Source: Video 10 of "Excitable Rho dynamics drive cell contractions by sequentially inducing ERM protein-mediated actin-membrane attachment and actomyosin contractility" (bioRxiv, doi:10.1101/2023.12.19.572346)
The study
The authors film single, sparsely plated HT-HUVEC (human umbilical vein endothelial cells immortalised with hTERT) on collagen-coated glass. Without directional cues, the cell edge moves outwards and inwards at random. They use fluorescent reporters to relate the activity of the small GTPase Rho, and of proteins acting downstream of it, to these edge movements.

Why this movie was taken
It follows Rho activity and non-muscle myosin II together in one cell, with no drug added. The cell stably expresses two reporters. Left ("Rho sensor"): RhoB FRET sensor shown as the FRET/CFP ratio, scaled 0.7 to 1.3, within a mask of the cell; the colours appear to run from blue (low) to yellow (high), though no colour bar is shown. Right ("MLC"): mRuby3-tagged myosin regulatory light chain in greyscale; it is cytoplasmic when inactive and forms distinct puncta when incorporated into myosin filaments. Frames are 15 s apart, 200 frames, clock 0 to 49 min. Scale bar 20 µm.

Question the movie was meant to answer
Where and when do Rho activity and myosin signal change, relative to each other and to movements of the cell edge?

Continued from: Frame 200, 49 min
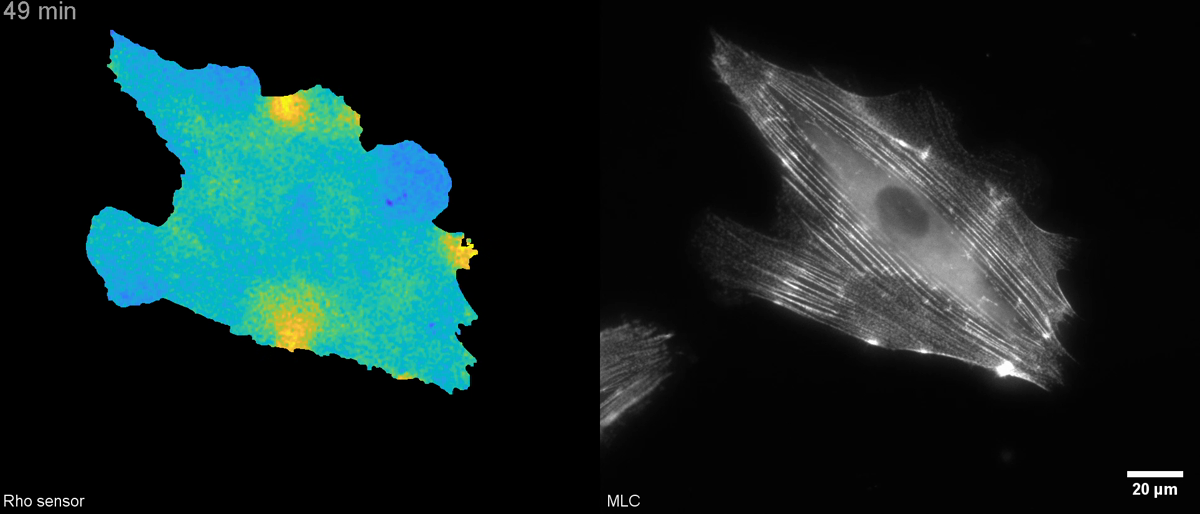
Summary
This endothelial cell runs each stretch of its edge as a semi-independent unit. GEFs and GAPs set local Rho activity; from other work, Rho acts through ROCK to assemble myosin II filaments that pull on actin.

Low-Rho lobes with little myosin extended, probably by actin assembly. Several later switched Rho on and retracted. One side lobe, Rho-rich from the start, collapsed by 19 min. The tail formed a Rho band from about 5 min, stalled at 6–7 min, slipped back from about 9 min and had shortened by over 20 µm at 19 min. The upper lobe's Rho rose at 5–6 min, its advance stopped at about 7 min and slow withdrawal followed, but its main collapse came at 20–23 min. The lower-flank bulge activated Rho from about 34 min and retracted between 38 and 49 min; an outer bulge followed.

Myosin condensed at withdrawn edges and outlasted Rho there, while stress fibres along the long axis persisted throughout. New low-Rho protrusions spread from about 17 min, some refilling collapsed regions. A neighbouring cell's thin lamella touched the opposite lobe from about 20 min and had drawn away by 45 min.

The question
The movie answers partly. Rho rose in discrete zones at or just behind the edge, before the main retraction in the tail (5–19 min), upper lobe (5–23 min), lower-flank bulge (34–49 min) and outer bulge (38–49 min). High RhoA also precedes retraction onset in fibrosarcoma cells [PMC8942371]. Protrusion stopped close to the start of the Rho rise at the rim, sometimes before it. Strong myosin accumulation came during or after retraction and persisted as Rho fell (upper lobe, 23–38 min; tail, 23–49 min). On one shoulder myosin peaked 3–4 min after Rho with little edge movement (26–31 min). Most protruding edge had low Rho and little myosin, although motile fibroblasts can have active RhoA at the leading edge [PMC4766498].

The coupling is loose: some edge retreated with little local Rho (tail corner, from 26 min), and a brief Rho rise gave little retraction (26–32 min). Compaction, mask loss of thin lamella and display saturation in both views blur timing and amounts. One unperturbed cell cannot establish cause.

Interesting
1. Rho rise was followed by the end of protrusion within minutes, but the delay to main retraction varied, from minutes in the tail to about 15 min in the upper lobe, which then accelerated. Tension may have to overcome local adhesion. The variation is fairly clear, the explanation a guess. Test: activate Rho optogenetically while imaging paxillin and traction forces.

2. The tail's myosin kept concentrating from 19 to about 27 min, after its edge had almost stopped, and lost only about half its bright area by 49 min, long after Rho had faded; a nearby corner withdrew with little Rho. Assembled myosin could act as a contractile memory. Build-up beyond simple compaction and persistence are clear, but lasting force is unproven. Test: phospho-MLC staining, FRAP, and cutting the cluster by laser.

3. Below the upper extremity, a Rho hotspot formed behind a retreating top while the adjacent low-Rho side advanced (34–43 min). That side stalled at about 44 min, when its Rho was barely raised, and Rho then climbed. Rho activation may follow ageing lamella. Confidence is moderate for the order, low for the mechanism. Test: image candidate GEFs and adhesions with the sensor, then deplete those GEFs.

